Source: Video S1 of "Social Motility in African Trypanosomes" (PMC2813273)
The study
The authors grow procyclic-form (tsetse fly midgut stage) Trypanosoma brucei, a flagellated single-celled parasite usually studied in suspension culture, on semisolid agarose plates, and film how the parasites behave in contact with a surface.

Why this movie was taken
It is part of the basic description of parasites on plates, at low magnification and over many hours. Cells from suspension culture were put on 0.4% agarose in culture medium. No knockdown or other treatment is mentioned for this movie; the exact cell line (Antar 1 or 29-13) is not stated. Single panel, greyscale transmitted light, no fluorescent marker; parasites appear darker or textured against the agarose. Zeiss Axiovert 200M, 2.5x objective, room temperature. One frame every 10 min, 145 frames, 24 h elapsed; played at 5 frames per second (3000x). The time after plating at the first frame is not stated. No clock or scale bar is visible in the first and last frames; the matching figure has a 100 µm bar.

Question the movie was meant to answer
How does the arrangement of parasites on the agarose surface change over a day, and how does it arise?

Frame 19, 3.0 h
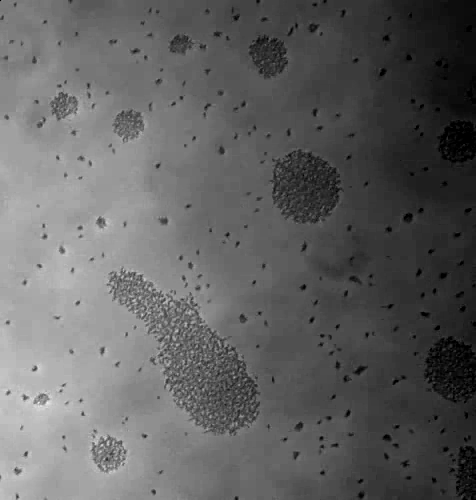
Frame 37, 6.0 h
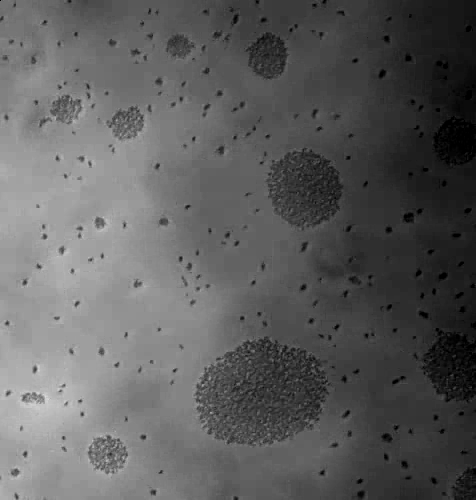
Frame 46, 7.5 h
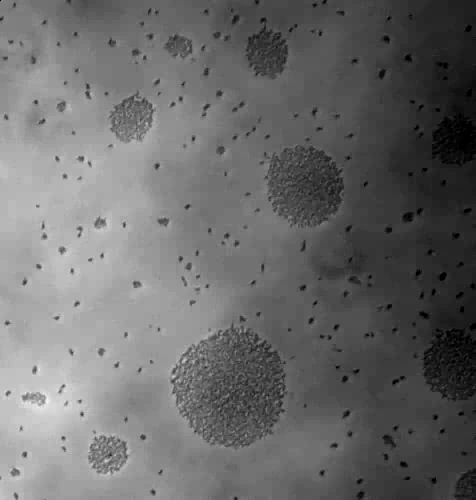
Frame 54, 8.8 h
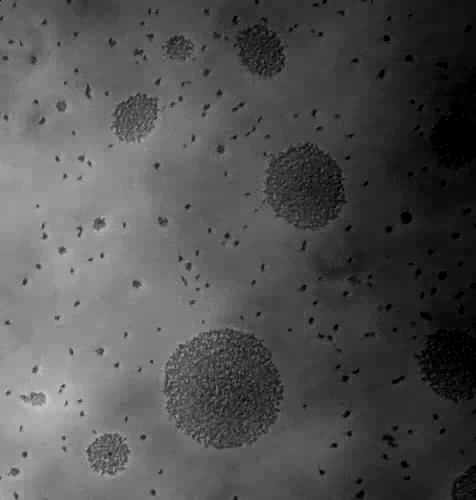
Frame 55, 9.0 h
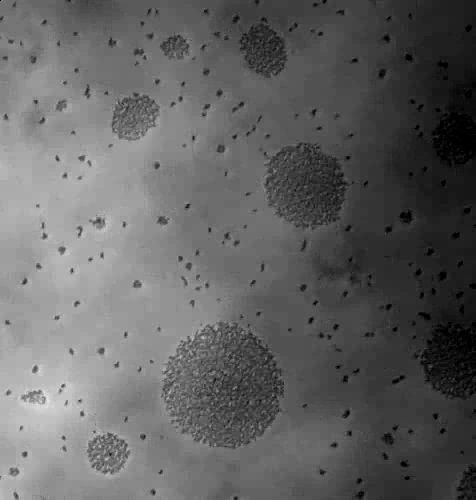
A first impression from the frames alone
A departing group repeatedly leaves a compact remnant on its old site, and some remnants grow again. Seen: when the left upper-left group left (about 6.7-7.0 h), a small clump stayed on its site. When the merged upper-left group left (9.5-10.2 h), a clump stayed inside the rear of its former footprint. After the topmost group moved down (by 11.5 h), one clump remained near its old site. The lower-left remnant of 2.8-3.0 h regrew to a sizeable disc by 17.7 h, and the upper-left remnants are larger by 24 h. The same happens at the smallest scale: after three tiny clumps gathered at about 20.5-22 h, specks remained at two of the vacated positions. Inference: part of each group may be held to the surface while the rest travels, so a moving group both empties and reseeds the surface. The held part could be attached cells, non-motile or dividing cells, or a droplet left behind by a retreating fluid edge. The background does not mention this.

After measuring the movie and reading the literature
Merging parasite groups leave clumps where they began
In one film of trypanosomes on agarose, all seven groups that could be followed as they left to join a neighbour left a small clump or specks on the old site, in five of the seven close to where the group was centred when filming began.

On agarose, procyclic trypanosomes gather into round communities that merge by streaming through a bridge. The first reader noticed that a departing community leaves something behind. It does in this movie: 7 of 7 departures with the whole footprint in view left a clump or specks. The share was 43% of the area in the lower-left community and 4-17% in the others. Two groups draw out a tail that thins and breaks; the topmost leaves separate specks at frame 69 that form one clump by frame 70.

What it needs and lacks comes first. No file shows whether the left cells are attached or motile, and no other movie shows a complete departure. The reader's own refutation test went against 6 of 7 footprints: only the lower-left holds a larger clump than random patches do, and clump counts are not raised. The case for the others rests on watching them form, and on position.

The remnants lie on average 5.2 px from the group's centre at frame 1, against 19.3 px for random points in the footprint. Singly this holds in 5 of 7; the middle-left and upper-left remnants fail it and are nearer the later centre. Only three groups separate the two centres well: 3.6 against 12.4 px, 1.4 against 8.3, 3.2 against 23.4. Remnants are also nearer the later centre than chance, so a simple tendency to leave the middle remains a rival. The test was devised after viewing, and some remnants were chosen by eye among several clumps. Specks overrun by a moving group reappeared in place in 10 of 31 cases, against about 1% of blank points; 21 did not, and some of the 10 are segmentation flicker.

I infer, without test, that something at the founding site retains cells: poorly motile or attached cells, or a dent or particle to which cells return. A fixed dark spot is seen in one remnant only. Pinch-off of a streaming tail may contribute; three remnants have a modest rear bias and four do not.

Six of six remnants measured grew, doubling in area in 10-25 h, but background clumps are too noisy for comparison, and two remnants also absorbed neighbours. The paper's doubling time is 24 h.

The paper displays remnants in Fig 1 but the parts I read do not mention them. The nearest paper opened describes bacterial microcolonies that move, merge and split. This is a real, modest finding from one plate, with its mechanism open.

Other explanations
1. Capillary or streaming pinch-off, the bridge breaking and leaving a satellite. FOR: tapered necks in A and D; a modest rear bias in A, C and D (rear percentile 0.29-0.38). AGAINST: B, E, F and G are not rearward (0.57-0.64), and F goes through separate specks. Probability 0.2 as sole cause.
2. Centre bias only, the middle of the group being last to leave. FOR: remnants are also nearer the pre-departure centre than chance (p=0.001); B and C are closer to it than to the frame-1 centre. AGAINST: A, D and F. Probability 0.2.
3. Pre-existing clumps or chance. FOR: 6 of 7 footprints are not richer than random patches. AGAINST: formation seen directly in A, D and F; location. Probability 0.1. A resident clump that the group formed around before filming cannot be excluded and would look like the favoured reading.
4. Special regrowth. No evidence: six remnants doubled in 10-25 h against the paper's 24 h; the background comparison is too noisy to decide, and C and A also gain by absorbing neighbours.
5. Drift or splicing artefact: rejected.

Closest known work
Nearest opened: PMC8481357 (passages), Flavobacterium johnsoniae microcolonies that move, merge and split over a day. Same: moving groups that do not stay whole. Differs: gliding bacterium under oil; passages read describe no remnant at the founding site. What is left as new is the position of the remnant and its occurrence in trypanosome mergers.
PMC2813273 (opened): the source; same movie, merging reported, remnants visible but not described in the parts read.
PMC4683075 (passages): review of trypanosome social motility; no remnants in passages found.
PMC11653114 (passages): fingering of large T. brucei colonies; no remnants in passages found.
Not opened (search listing only): PMC11623706, isolated swarmers immobile where liquid is depleted; PMC7987620, PMC4214818, PMC13489481, PMC8365994.

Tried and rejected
A first footprint segmentation picked wrong objects for C, D and E; redone with overlays checked by eye. A first overrun-speck test counted segmentation flicker (34 of 55); repeated with a size limit on the covering group (10 of 31). The claim that remnants grow as fast as ordinary clumps was dropped: background area traces are too noisy, with many negative fits. The A mask fails late (frames 135-145), so its growth was fitted only to frame 110.

